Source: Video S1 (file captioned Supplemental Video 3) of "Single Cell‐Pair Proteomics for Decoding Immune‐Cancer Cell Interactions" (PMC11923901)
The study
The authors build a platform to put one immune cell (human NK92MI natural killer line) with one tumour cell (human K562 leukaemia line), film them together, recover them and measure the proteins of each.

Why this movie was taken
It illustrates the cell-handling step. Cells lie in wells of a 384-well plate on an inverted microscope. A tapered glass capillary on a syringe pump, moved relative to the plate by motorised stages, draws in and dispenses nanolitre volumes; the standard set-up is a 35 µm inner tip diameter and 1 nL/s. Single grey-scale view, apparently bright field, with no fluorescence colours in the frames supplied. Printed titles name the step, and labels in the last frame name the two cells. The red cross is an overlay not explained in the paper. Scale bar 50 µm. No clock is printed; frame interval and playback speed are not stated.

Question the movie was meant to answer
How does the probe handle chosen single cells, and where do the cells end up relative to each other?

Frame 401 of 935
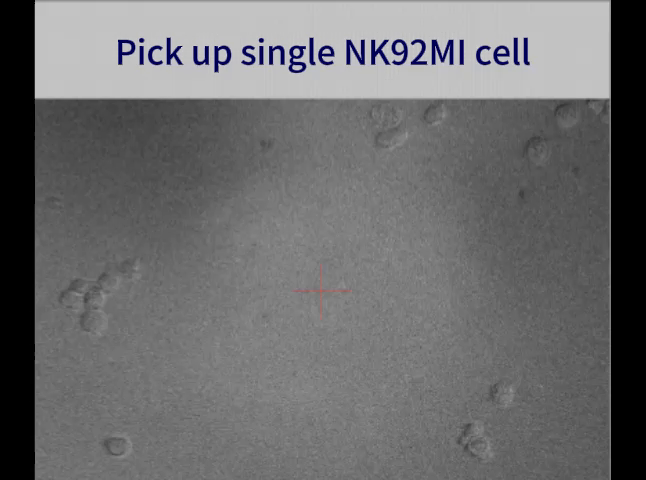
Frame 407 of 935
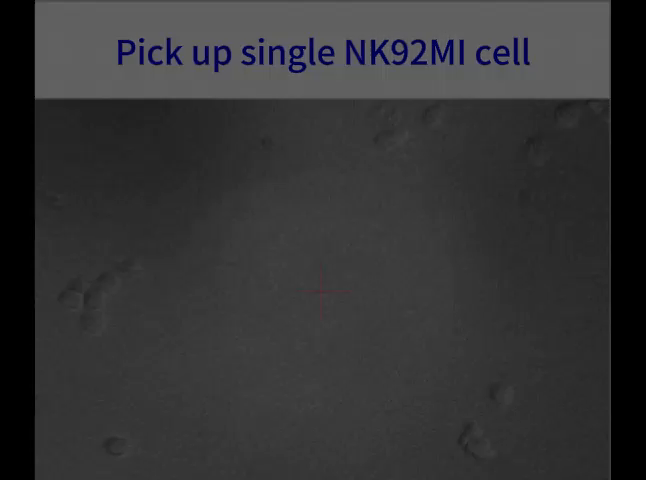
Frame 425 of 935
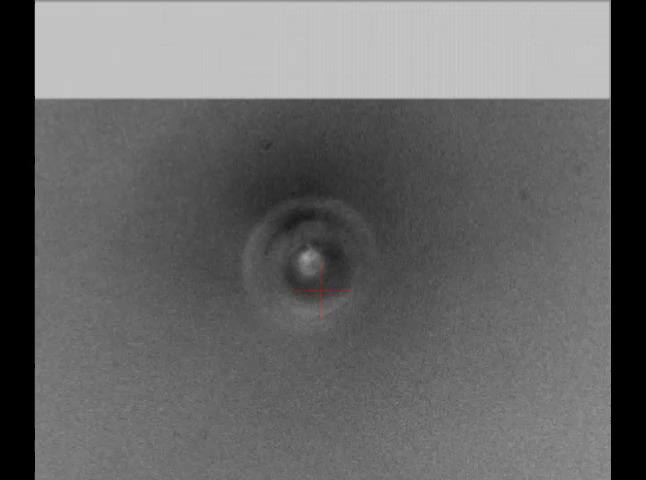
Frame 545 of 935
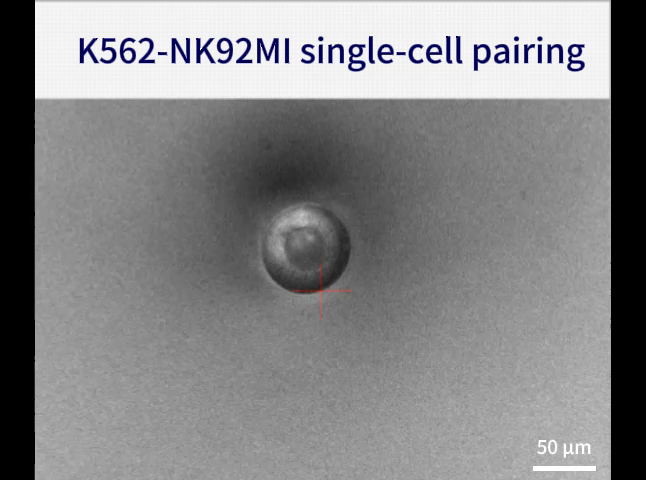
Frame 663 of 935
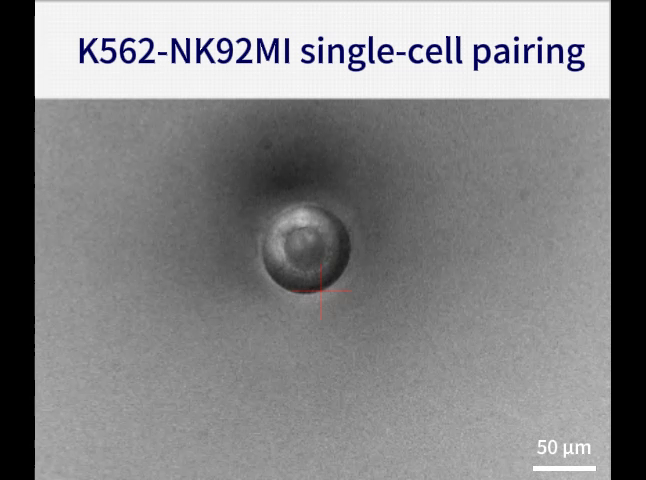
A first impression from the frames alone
The two cells appear close together and apparently in reverse pick order, so NK–K562 contact may begin inside the capillary. Seen: K562 is picked before NK92MI. At delivery the tip stands for roughly 280 frames with no cell visible, then a K562-sized edge forms (about 709–719) and a second edge appears with the NK92MI outline only about 16–18 frames later (by 737). Known geometry: cells about 21 and 15–16 µm wide add up to 36–37 µm, slightly more than the 35 µm bore, so undeformed spheres could not lie side by side or pass freely at the narrow mouth. Larger cells of similar density also settle faster. Inference: if one capillary carried both cells, K562 may have caught up with or passed NK92MI in the wider taper, touching it before release. Time zero for synapse formation and proteomics would then precede the visible pairing. Separate loading, video cuts, label timing and refraction are plausible alternatives.

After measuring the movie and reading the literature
Paired cells meet in tip; order is unclear
In the one delivery filmed, two cells appear at the mouth of the glass tube one soon after the other, which is what the method is designed to do; whether they came out in the wrong order cannot be told, because the movie and the paper disagree on which cell was picked first.

The question was whether the two cells leave the capillary in reverse pick order, so that the killer cell and its target touch before they are seen paired. Three tests would decide it: side imaging of the bore, raw footage with a clock, and dyed cells. None can be run here, and everything below concerns one delivery of one pair.

Part of the observation holds. With the tip still, the bore is unchanged for frames 490-690. A first change starts at 705-711 and becomes a K562-sized edge by 715; a second starts at 729-737 (images). The interval is 18-32 frames. The second step coincides with the printed NK92MI ring and was measured with a pattern built from later frames, so it is weaker evidence than the first, but the change lies outside the masked label and persists. No earlier cell is seen at the mouth; the taper above it is not imaged.

The reverse order cannot be decided. The clips are joined by fades. The Methods name NK92MI before K562, and Figure 1b2 titles NK92MI as the first pick; four of four neighbouring cells compared match this movie's K562 field. With the movie's cell labels, that order makes K562 leaving first plain last in, first out. Against this, the movie titles say the opposite, a small tip drift leans the same way, and Figure 1b2 seems to label the final pair the other way round. Taken whole, the movie gives first in, first out, and so does the figure. Size favours the movie's labels (25 px against a 27 px K562 target), but NK-field cells overlap.

The geometric argument is weaker than stated. Fitted diameters sum to about 34 um, equal to the bore within error. Yet the final pair spans a circle of about 40 um on the movie bar, wider than the bore, so the cells shifted on lifting or the bar is off; movie and figure bars appear to disagree. Even a true swap needs no contact, since laminar flow lets an axial cell overtake one near the wall (inference).

Contact at the mouth before lifting is probable, not resolved in the image. It is the method's stated principle, so it is in the source paper. The paper starts its clock about five minutes after pairing, which probably dwarfs any head start during delivery. Contact of seconds to minutes can suffice for adhesion in other cells; nothing here shows synapse formation.

Neither other movie shows the probe. What remains is a caution that movie and paper disagree on pick order.

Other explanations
(1) Loaded K562 then NK92MI, and K562 overtook NK92MI (about 0.3). For: movie titles, weak tip-position trend. Against: Methods and Fig. 1b2 order. Needs no contact: in laminar tube flow a cell near the axis outruns one near the wall, and the upper bore is 150 um (established knowledge; not tested here). Differential settling is slow: about 7 um/s by Stokes' law with an assumed 50 kg/m3 density difference, about 17% faster for the mean K562 than the mean NK92MI.
(2) Cell labels swapped in the movie, NK92MI arriving first (about 0.15). For: Fig. 1b2 pairing panels (very low resolution). Against: sizes, not decisive.
(3) Clips from different runs or separate loading (about 0.05). For: fades. Against: paper describes one probe loaded sequentially; Fig. 1b2 uses the material as one series.
(4) Second arrival is a label or refraction artefact. Against: change persists with labels masked. Not fully excluded, as it starts with the label and part of its z rise is by construction.
(5) Geometry forbids side-by-side cells. Not supported: 34 um is within error of the bore. But a measurement against simple confinement too: the final pair reaches about 25 px from the tip centre on both cells, a circle of about 40 um on the movie bar, wider than 35 um; either the cells shifted as the tip lifted or the scale is off. On the Fig. 1b2 bar (roughly 1.4x different) it would be about 28 um.

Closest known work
Nearest: PMC11923901 (opened, source), the same experiment, which already states contact inside the tip before withdrawal; left over is only the arrival interval in one delivery and the movie-figure conflict. PMC8385055 (opened, passages): NK-K562 pairs in droplets, imaged hourly for 10 h; no capillary. PMC12196108 (opened, passages): optical tweezers bring lymphoma and stromal cells together; average minimum adhesion time 15.5 to 132.9 s by line; relevant to seconds-to-minutes contact, not to NK killing. PMC3945532 and PMC11589710 (abstracts only): NK-target contacts in microwells; size-selective pairing. Five searches returned no study of exit order of two cells from one capillary; open-access titles and abstracts only.

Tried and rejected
Looked for an earlier unlabelled arrival in frames 490-690: none, the later arrivals serving as positive control. Real time: no clock or file rate available, and pump rate was not used to invent one. Scale from the tip: outer rim about 88 px, about 70 um on the movie bar; Fig. 2f's outer-to-inner ratio of about 2 agrees with the movie bar, while the Fig. 1b2 bar and the K562 mean size favour a smaller scale; left open. Hough detection of field cells failed; seeded circle fits replaced it, with weak values for faint cells. Tip position as a guide to clip order is only suggestive.

